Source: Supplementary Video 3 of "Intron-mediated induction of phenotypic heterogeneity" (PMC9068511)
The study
The authors expose Saccharomyces cerevisiae to stresses such as lithium chloride (LiCl), measure the ribosomal protein Rps22B in single cells, and test what an intron in the 5' untranslated region of its gene, RPS22B, does for cells facing starvation.

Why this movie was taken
It is an example field of the mutant in which that 5' UTR intron is deleted; a separate movie shows the intron-containing control strain. Rps22B is tagged with GFP (green). Cytoplasmic mCherry (red) is expressed constitutively as a marker of cell integrity; cells lose it after lysis. Colours are overlaid on a view of cell outlines. Cells sit in a microfluidic chamber at 30 °C, imaged through a 100x objective, and are flushed in turn with rich medium (YPD), YPD with LiCl, starvation buffer (PBS, 6 h) and YPD again. The printed clock runs from 0 to 24 h, about 10 min per frame; the label beside it names the current medium. Scale bar 10 µm.

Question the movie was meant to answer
How do Rps22B level, growth and survival of individual cells lacking this intron change as the medium changes?

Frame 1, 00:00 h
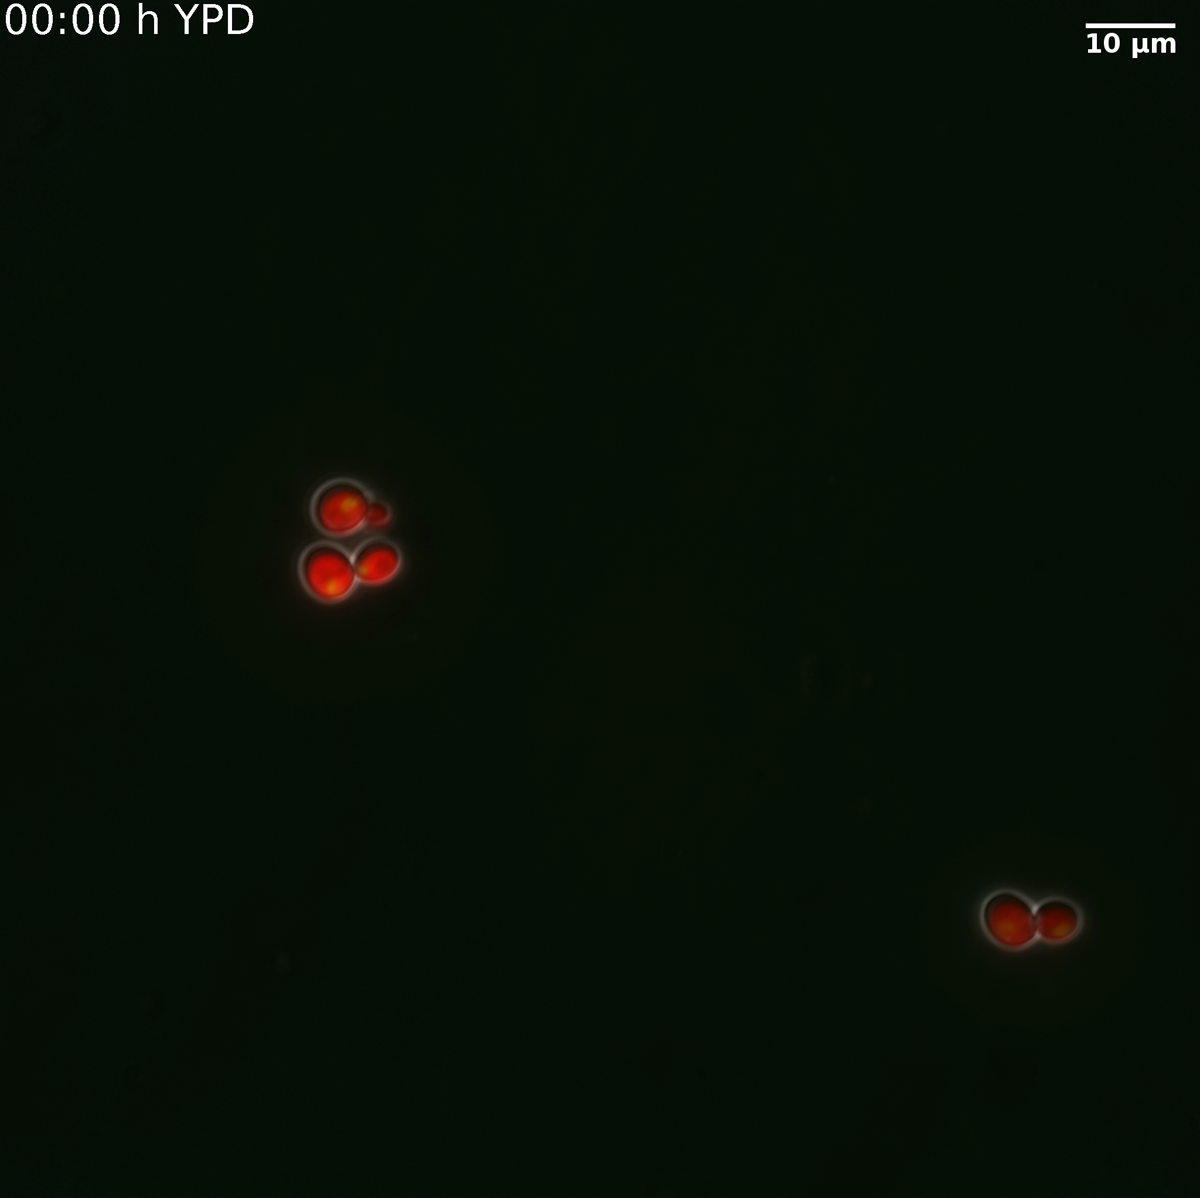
These budding yeast cells build ribosomes from proteins that are often encoded by duplicate genes. Rps22, a protein of the small (40S) subunit, comes from RPS22A and RPS22B. In rich medium, TORC1 and PKA signalling normally keeps ribosomal protein genes highly active; stress and starvation shut them down, saving a large cost. An intron in the 5' UTR gives RPS22B a further control point, because the transcript must be spliced before it is translated efficiently. These mutants lack that intron, so the experiment asks whether they can still adjust Rps22B in LiCl, and whether that affects their survival in PBS and their return to growth.

At the start in YPD, the cells are intact and in the division cycle. All keep cytoplasmic mCherry. One mother carries a small bud, so it has recently passed the G1 commitment point, while two mother–bud pairs are large-budded, late in the cycle or just divided. Rps22B-GFP is modest against mCherry and most evident as a patch within several cells. This could be nuclear or nucleolar protein awaiting ribosome assembly, or vacuolar signal; without a compartment marker I cannot tell. The pair standing apart has dimmer mCherry, probably ordinary cell-to-cell variation, as its outlines look healthy. This is the baseline; growth rate cannot yet be judged.

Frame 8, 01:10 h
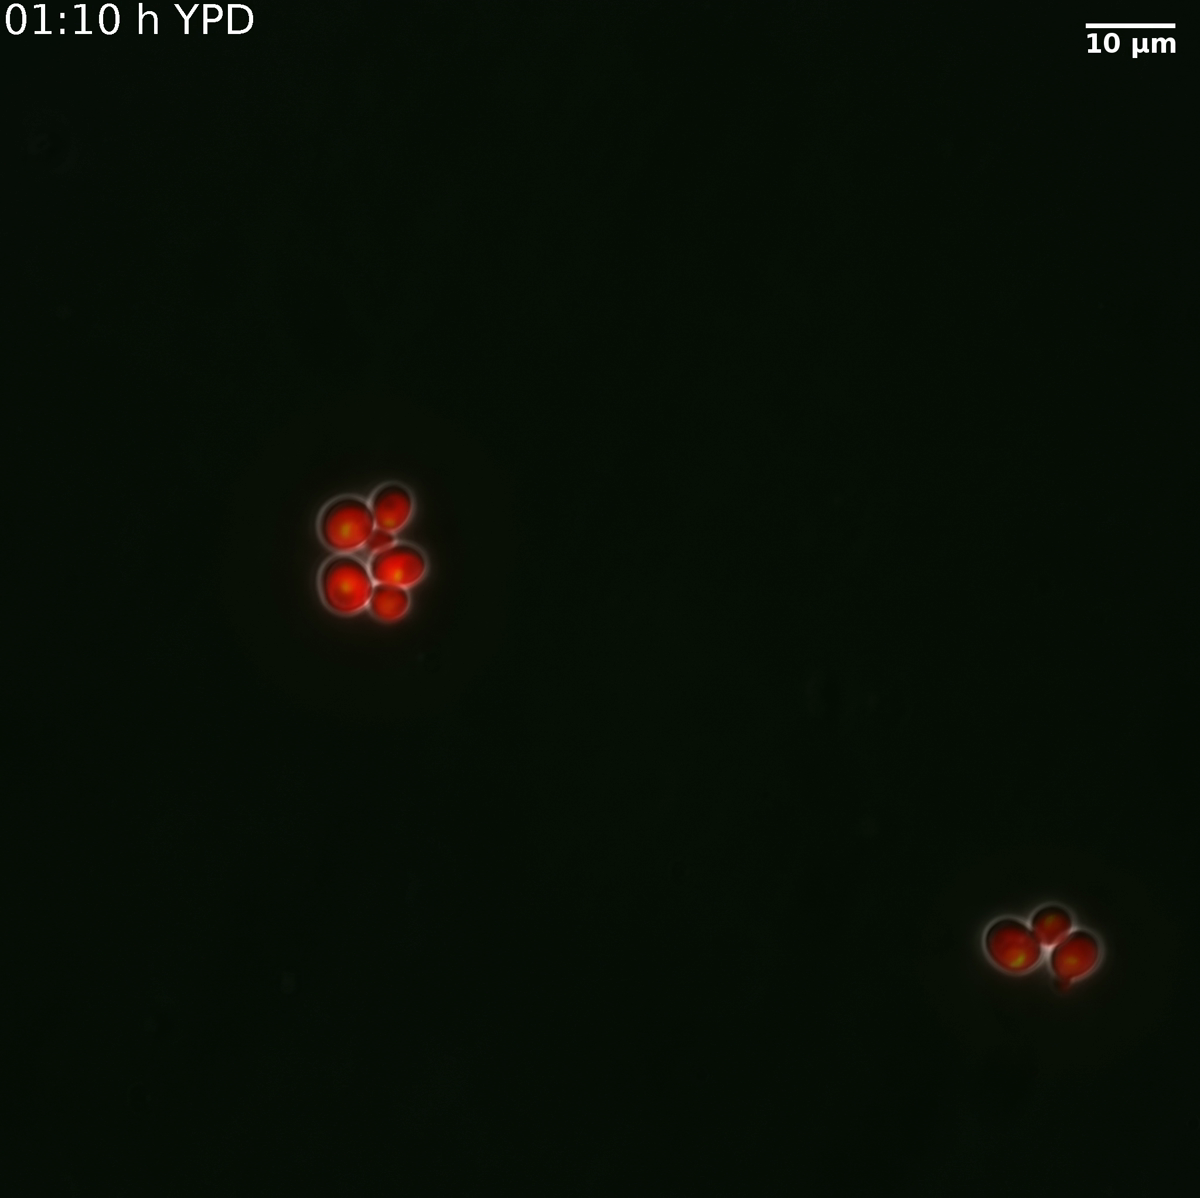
The intron mutants are growing and dividing briskly in YPD, so this deletion does not prevent rapid proliferation while nutrients are plentiful. The upper mother's small bud has swollen into a nearly full-sized daughter, and a new small bud has emerged at their junction. One budding cycle therefore takes roughly 70–90 min, close to typical yeast growth in rich medium. The pair below started a bud by about 00:20 and the separate pair by about 00:40–00:50, which fits my reading that both were finishing or had just finished division.

In the separate pair, the smaller cell, probably the daughter, is only now starting its own bud. Newborn daughters usually spend longer in G1, growing until Whi5 is dilute enough for Start. The mothers' new buds lie beside the previous division site, as in axial (haploid-type) budding, but this daughter's bud emerges away from her mother, so the pattern is not strict.

Rps22B-GFP shows no sustained rise or fall; its patches persist but shift. All cells keep mCherry, so none has lysed.

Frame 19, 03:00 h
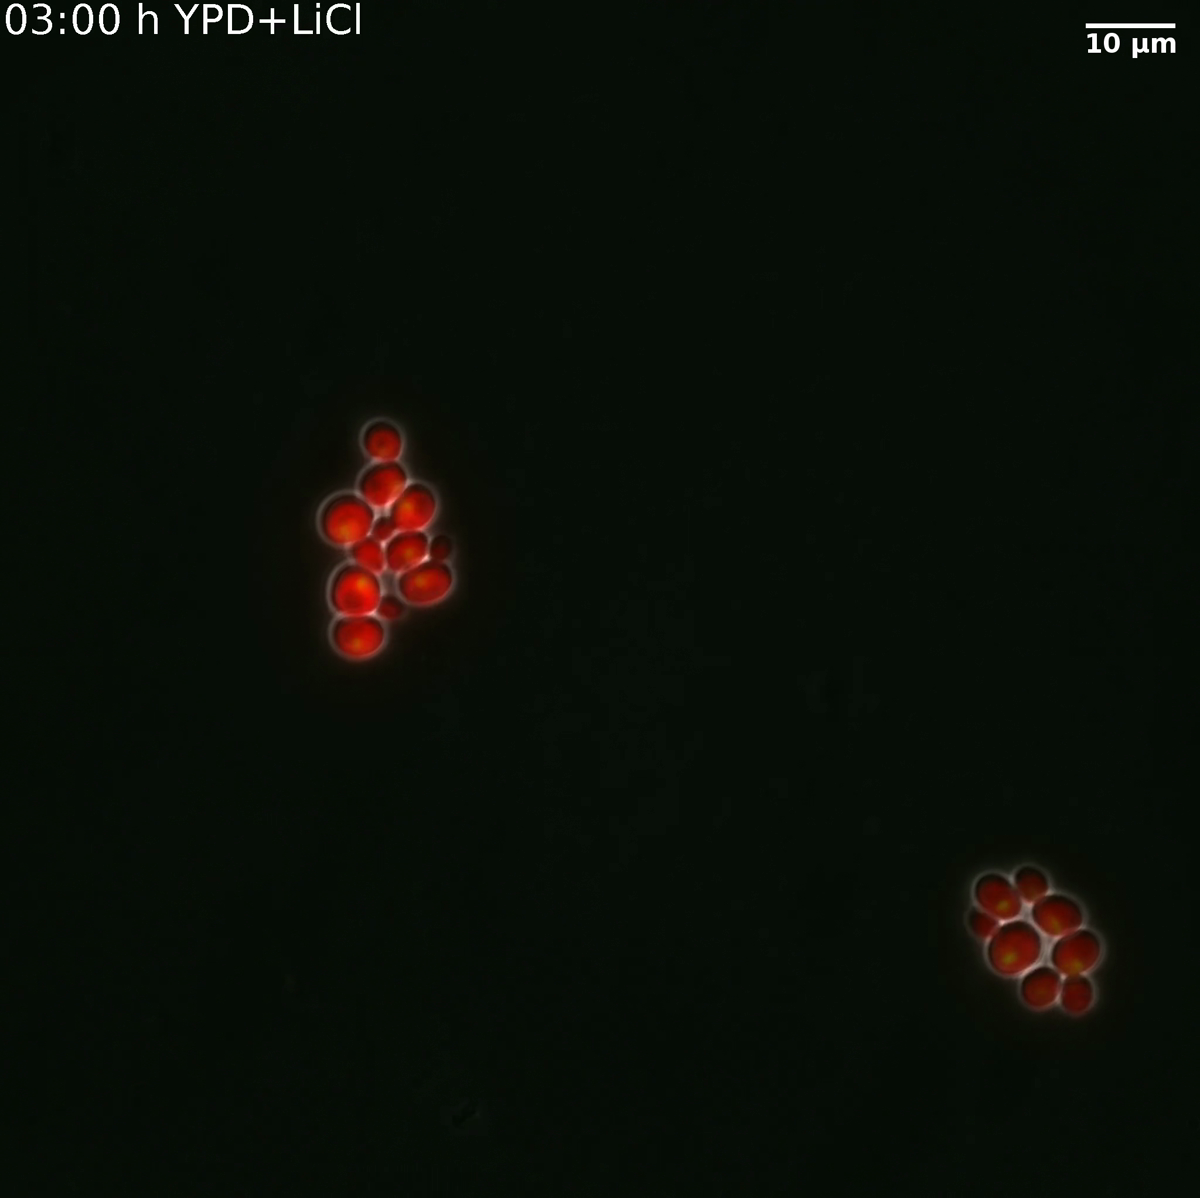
The mutants kept proliferating through the rest of the YPD phase, roughly doubling from 10 to 20 cell bodies (buds included) in 110 minutes. Daughters still lag: the upper daughter made its first bud near 01:40–01:50, about 40 minutes after its mother had rebudded, as expected of a small cell growing toward Start. That bud faces away from the mother.

The Rps22B-GFP patch behaves like a nucleus. In the separate group one stretches through a bud neck at 01:40, and by 01:50 mother and bud each carry their own. Vacuoles also pass into buds, but this fits better a dividing nucleus or nucleolus loaded with protein for ribosome assembly.

LiCl arrived between 02:50 and 03:00. Two of three tiny buds in the upper group were already out at 02:50 in YPD and the third shows by 03:00, so these cells had probably committed to the cycle before the stress could act. Lithium is known to inhibit Hal2, causing pAp to build up and block RNA-processing exonucleases; high salt also triggers Hog1 signalling and Ena1-driven ion export. None of this is visible yet: cells show no obvious shrinkage, Rps22B-GFP has not clearly changed, and all retain mCherry. The separate group's descendants remain dimmer in mCherry, so that difference is inherited or reflects uneven illumination.

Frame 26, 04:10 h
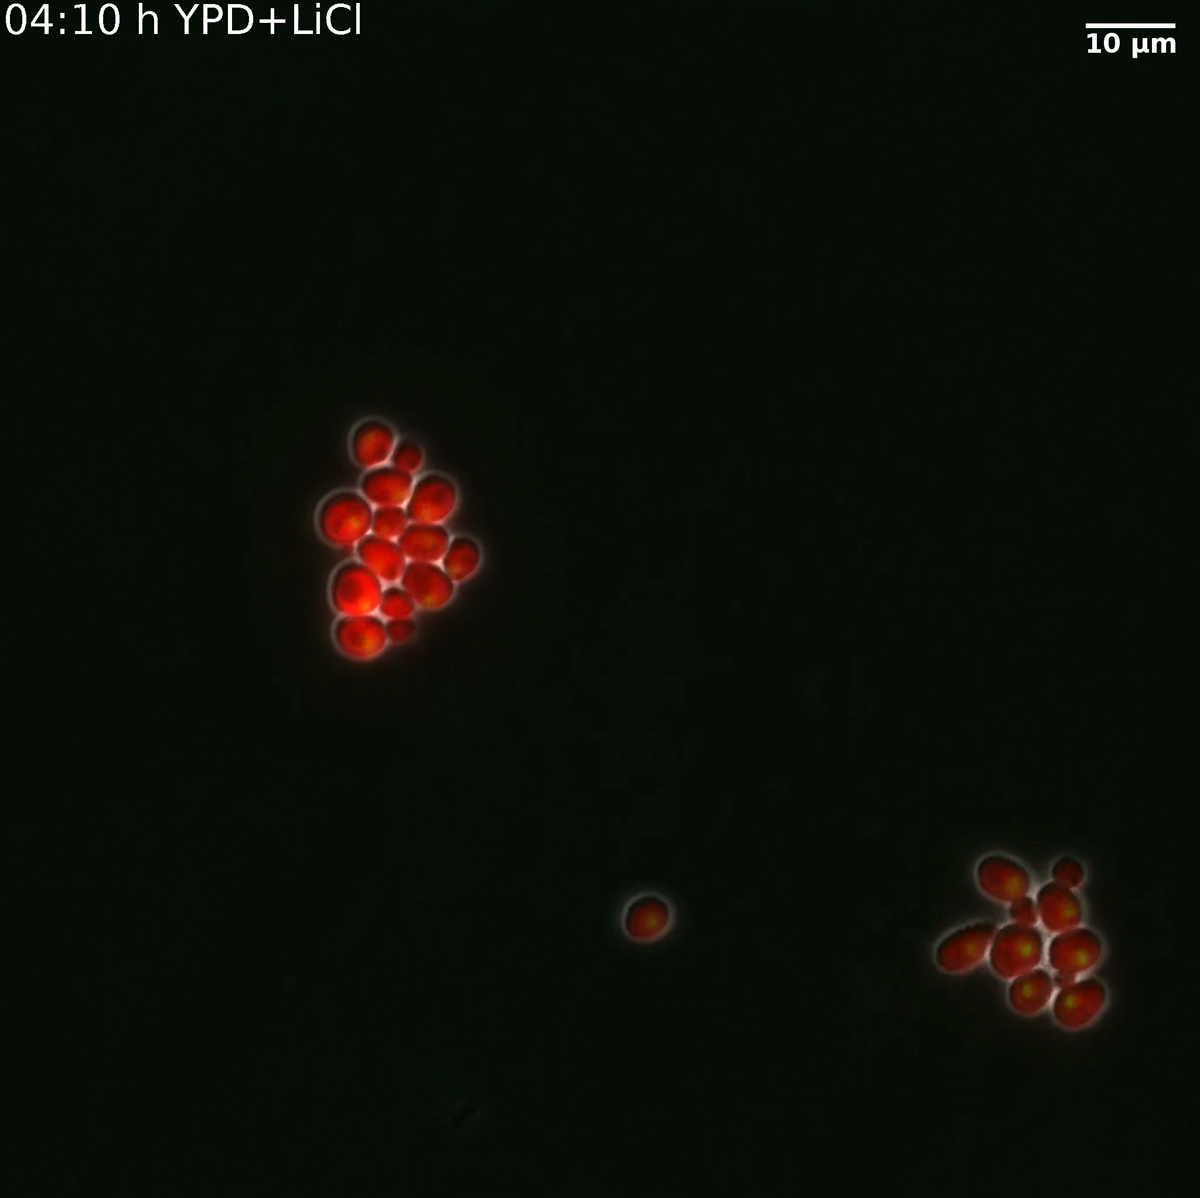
LiCl has slowed the mutants' budding cycle without stopping it. Counting a daughter that drifted away, they went from 20 to 25 cell bodies in 70 minutes, where their YPD rate would have given about 31; the area they cover now doubles in about 170 minutes, against 115 in YPD. The three buds that were tiny when LiCl arrived are still clearly smaller than their mothers. Two more buds appeared in the upper group by 03:40 and have grown little since, so Start was still possible early in the stress. In yeast generally, salt stress delays the cycle through Hog1 and Hal2 inhibition slows growth, either of which could act here.

The separate group is less restrained. A bud that was tiny at 02:50 grows into a full-sized, markedly elongated cell by 04:10. Such elongation usually means prolonged growth at the bud tip, probably because mitosis was delayed.

The unbudded cell between the groups is very probably that group's own daughter: the daughter vanishes and this cell settles between 03:40 and 03:50, matching in size and in dim mCherry. It stays dim in its new place, so dim mCherry is probably inherited. Rps22B-GFP shows no clear collapse, and all cells keep mCherry, so none has lysed.

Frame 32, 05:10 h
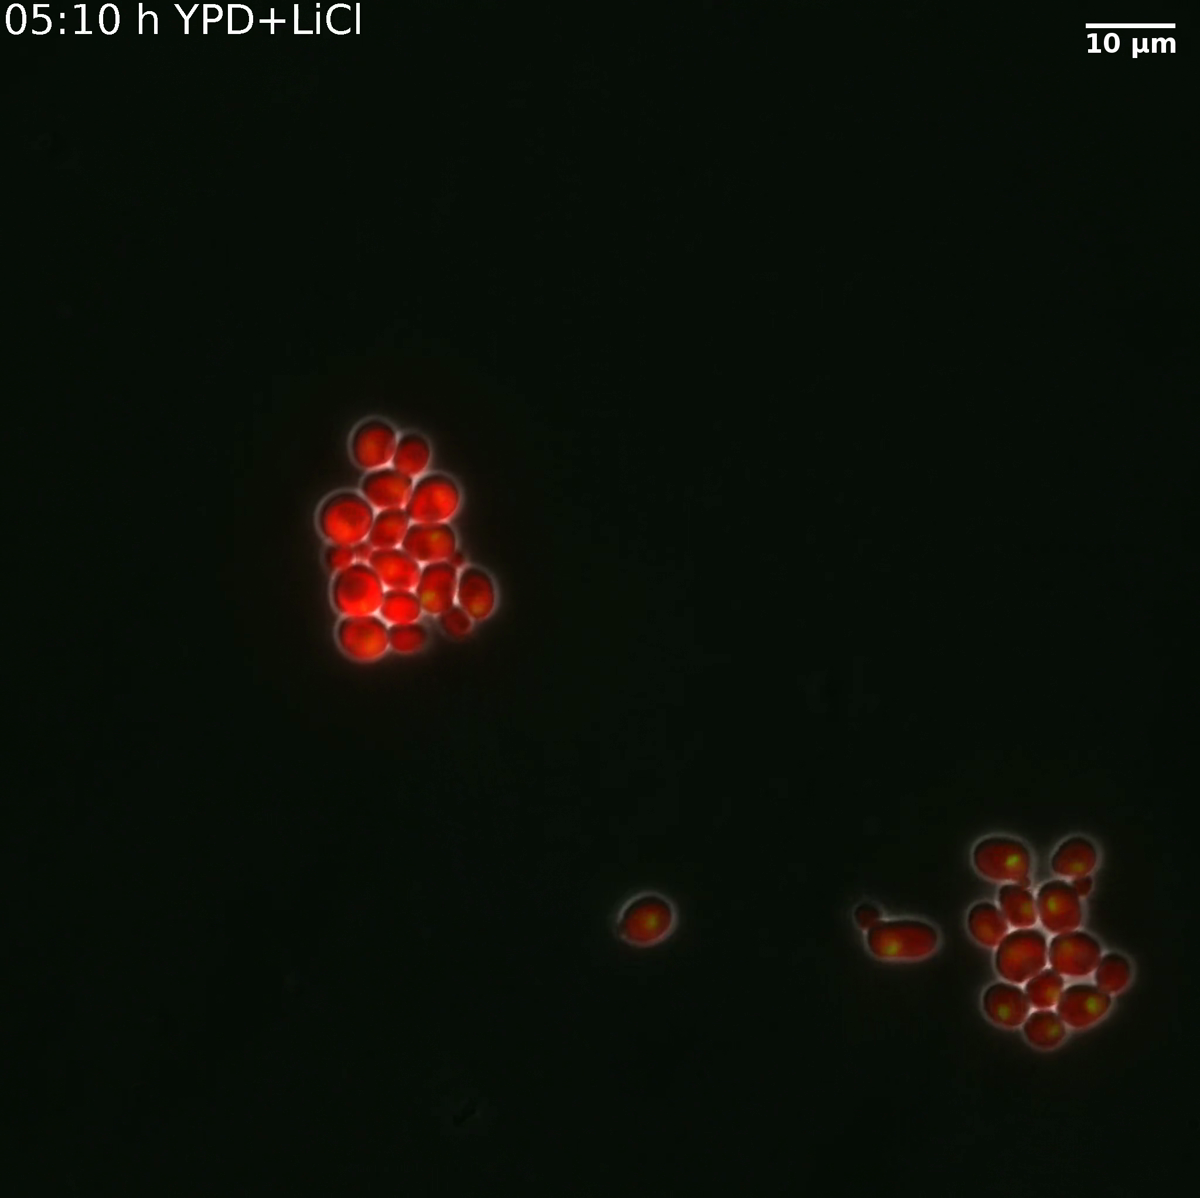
The mutants start many new cycles in LiCl, but their growth itself has not sped up. Buildup to 34 bodies from 25 in an hour approaches the YPD rate, yet the area the cells cover keeps doubling in about 170 minutes, as in the first hour of stress. The burst of buds therefore probably comes from cells released together from a shared delay, rather than from full acclimation. In other yeast, Hog1 activity fades once osmotic balance returns and induced Ena1 pumps out lithium; something similar may let these cycles resume.

The two groups are diverging. The separate group and its elongated member enlarge almost as fast as before, whereas the upper group lags. Even so, stalled buds there have enlarged, and a daughter at its edge budded at about 04:40–04:50, with a clearly larger bud by 05:10. The elongated cell separated from the lower group by 04:20, then budded around 05:00, so new cycles start well into the stress.

Rps22B-GFP is not collapsing: compact patches are sharper in several lower-group cells but fainter in some upper ones, with no uniform trend. Every cell keeps mCherry, so none has lysed.

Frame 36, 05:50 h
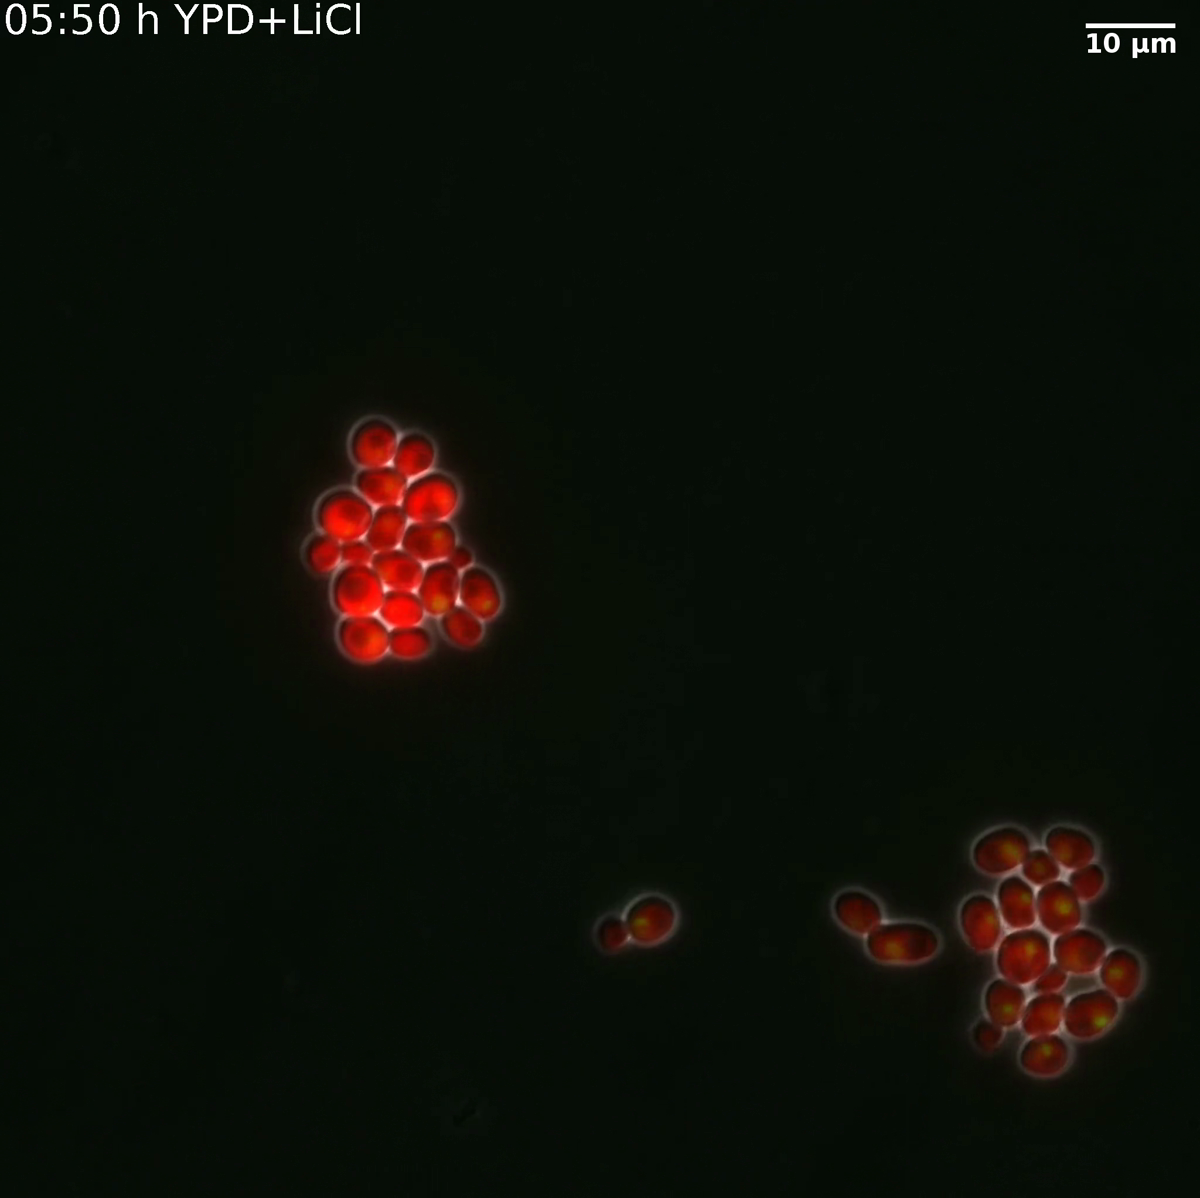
The mutants keep building daughters in LiCl at the same slowed pace, but unequally between the two families. In 40 minutes they go from 34 to 38 bodies, where the YPD rate would give about 44. All four additions are in the lower family: three new buds in the group, plus one on the daughter that drifted off, which budded around 05:10–05:20. Since LiCl arrived, that family has gone from 8 to 20 bodies, a doubling near 130 minutes. The upper group, from 12 to 18, needs nearly five hours; its mCherry has brightened meanwhile, as expected when protein is diluted more slowly. Bud growth itself can be fast: the elongated cell's bud, tiny at 05:10, is now a sizeable daughter.

Rps22B-GFP diverges too. The bright patches of the upper group are about a quarter dimmer than before LiCl, while those of the lower group are unchanged; a focus difference could contribute. In other yeast work, the nuclease Rnt1 cleaves this intron and sends unspliced RPS22B RNA for decay (PMC12363893). These mutants lack that route, so the upper group's decline would need another cause, such as less ribosomal protein gene transcription. All cells retain mCherry.

